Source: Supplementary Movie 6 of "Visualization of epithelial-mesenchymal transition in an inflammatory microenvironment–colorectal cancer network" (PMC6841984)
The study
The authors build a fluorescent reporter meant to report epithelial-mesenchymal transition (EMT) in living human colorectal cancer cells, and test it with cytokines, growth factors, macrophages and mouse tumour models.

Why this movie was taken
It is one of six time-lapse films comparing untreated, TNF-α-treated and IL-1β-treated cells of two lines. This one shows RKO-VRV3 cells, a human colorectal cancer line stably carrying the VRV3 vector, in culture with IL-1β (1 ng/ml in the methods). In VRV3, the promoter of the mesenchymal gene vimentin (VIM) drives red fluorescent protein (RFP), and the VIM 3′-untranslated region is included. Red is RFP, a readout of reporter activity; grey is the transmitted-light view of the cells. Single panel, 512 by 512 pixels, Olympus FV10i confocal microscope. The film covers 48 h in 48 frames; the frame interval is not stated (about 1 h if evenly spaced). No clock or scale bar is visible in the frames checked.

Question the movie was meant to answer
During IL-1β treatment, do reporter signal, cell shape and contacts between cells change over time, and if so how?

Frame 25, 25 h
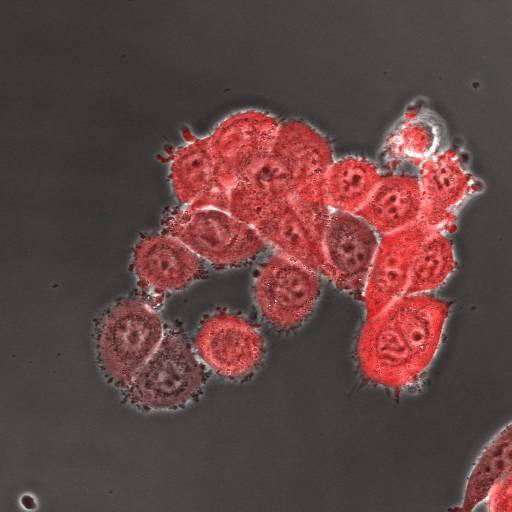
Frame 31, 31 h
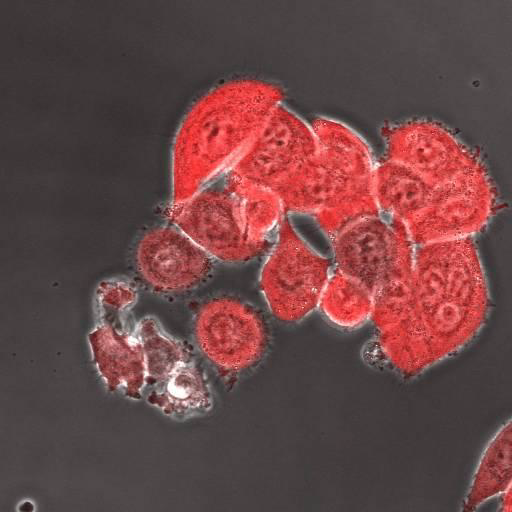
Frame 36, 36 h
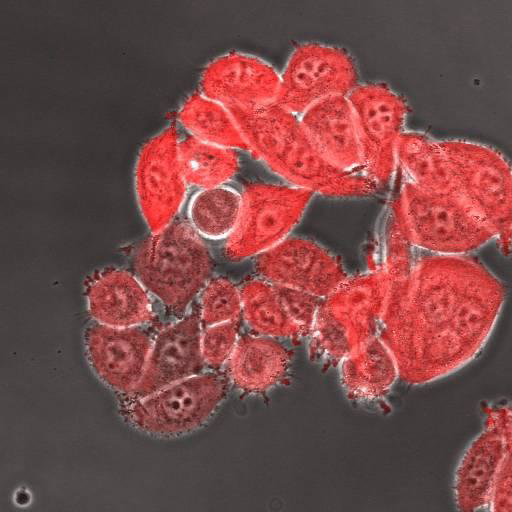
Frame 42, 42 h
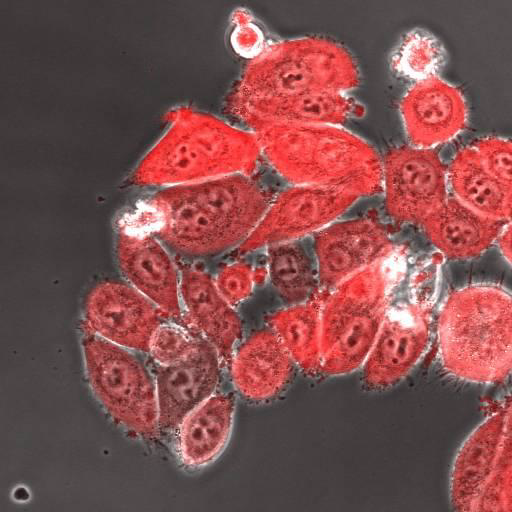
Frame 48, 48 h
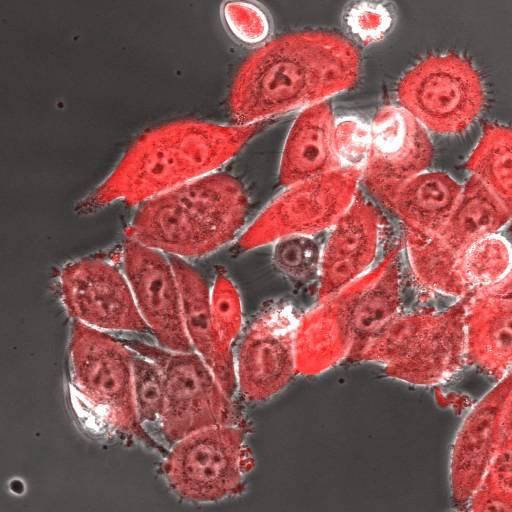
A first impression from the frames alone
Sister cells apparently rejoin, then the multinucleate cell stays rounded for about 7 h. Seen: the border between unequal daughters of the 21 h division disappears by 26 h. The resulting large cell shows two or three nuclear profiles to 37 h, rounds by 38 h and breaks up only around 45 h, while its neighbours complete rounding and division in about 1 to 2 h. Known: extra chromosomes and centrosomes can prolong the spindle checkpoint. Inferred: failed cytokinesis made a polyploid cell whose next mitosis was delayed. Following one cell from border loss to abnormal mitosis gives a usable origin story for polyploidy in this culture.

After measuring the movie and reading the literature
Multinucleate cancer cell rounds up for hours
In one colorectal cancer cell family, already dividing abnormally early in the film, a large cell with several apparent nuclei rounds up for seven frames (about 7 h); whether two sisters rejoined at 26 h or only overlapped cannot be settled from these pictures.

Cancer cells often become polyploid when division starts but the daughters fail to stay apart. The first reader proposed such an origin for one giant cell in this IL-1β-treated colorectal culture, then a delayed mitosis. Two deciding tests, a membrane and a chromatin label, do not exist for this film, and the evidence is one lineage.

The main visible events are there. A rounded cell becomes two unequal bodies at frame 22. A sharp border separates them at 23-25 and then fades: the phase peak drops from 41-56 grey levels to 13-28, and the reporter dip weakens. The large cell shows several nuclear profiles, rounds between 37 and 38, and keeps a halo through 44. Two neighbours followed by eye were round for one and two frames.

The story needs correcting. The lower daughter already has two nuclear profiles at 24-25, before its border disappears, so rejoining at 26 h cannot be the sole origin. The same clone had behaved abnormally before: one large cell became two bodies at frame 8, four at 9 and three at 10, and the middle one carried two nuclei at 12-14, though line profiles of that event are equivocal. Most important, border loss is not proof of fusion here. The border with a third cell falls to 14-20 at 32-33 and returns to 103 at 37, and a mass of untreated cells regains borders within one frame. Only two cells are evident at the site at 38, but a strip-like cell reaching upward makes identities insecure. Overlap is now slightly favoured for the 26 h event.

The seven-frame rounding fits a slow mitosis but does not prove it. The cell widens and loses halo at 42, then rounds again at 43, and it meets the image edge from 40. Spread cells with nuclei at 46-48 argue against death. One untreated cell with visible nucleoli stays round about as long. The apparent binucleate parent went from flat to divided between frames 20 and 22, so extra nuclei do not always delay division.

The text, Figs 1-3 and Supplementary Fig. 5 do not report this; they concern reporter signal, markers, shape and migration. The nearest paper opened filmed four daughters fusing into one multinucleate cell, and sisters fusing hours after division, in asbestos-treated cells.

Verdict: real shape changes in one lineage, interpretation only partly supported, a known kind. Cause, checkpoint delay and any role of IL-1β are untested.

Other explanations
1. Overlap, no rejoining at 26 h (about 0.6). For: the third cell's border drops to 14-20 and returns to 103; untreated Movie 4 borders return within one frame. Against: no clear third cell at 38.

2. The lower daughter became multinucleate directly at the 22 h division (about 0.5; compatible with 1). For: two profiles at 24-25. Against: one lobed nucleus with two nucleoli cannot be excluded.

3. Rounding without mitosis, or two successive roundings (about 0.4). For: flattening at 41-42; the untreated round cell. Against: no nucleoli seen at 38-40, very large size.

4. Death (about 0.1). Against: spread bright cells with nuclei at the site at 46-48.

5. Repeated or spliced frames, or a focus jump (under 0.05). All consecutive frames differ; sharpness is 526-629 over frames 36-48.

6. An effect of IL-1β: untestable with one lineage; the four-body division is already seen at frame 9.

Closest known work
Nearest, opened (passages): PMC4891019. Asbestos-treated LC-HK2 and RPE-1 cells: a multinucleated cell divides into four daughters that fuse; three daughters of which two fuse; sisters that fuse after 7 h or 3 h in cytokinesis. Same: multipolar division, apparent rejoining within hours, multinucleate cell dividing again. Differs: fibres, other lines, chromatin label in one line. What is left as new here: only the cell line and culture, plus a seven-frame rounding in one cell.

Opened (passages): PMC6721694, heat-stressed MGC-803 and MCF-7: polyploidy by slippage, cytokinesis failure or fusion, then multipolar division; spontaneous fusion only about 0.2-0.4% of pairs, which weighs against a chance fusion. PMC3208627: 91% of drug-made binucleate HCT116 cells enter mitosis, bipolar or multipolar.

Not opened, abstracts from search only: PMC11090133 (late cytokinetic regression in human hepatocytes with NORMAL mitotic timing), PMC10406903 (IL-1β and polyploid giant lung cancer cells after docetaxel), PMC9957731 (giant-cell formation filmed).

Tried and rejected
Two automatic round-cell detectors failed their positive control: the first lost the target after frame 40; the second split it into 38-41 and 43-45 and gave many false hits (98 tracks in Movie 6, 109 in Movie 4). No rounding-time statistics are claimed. Watershed areas at frames 24-25 leaked. RFP could not decide fusion: neighbours are equally bright and compression is blocky. Border profiles were tested on a border that later returned and failed to tell merged from overlapped. The 9-to-10 profile is equivocal. No evidence of frame repeats or a focus jump.

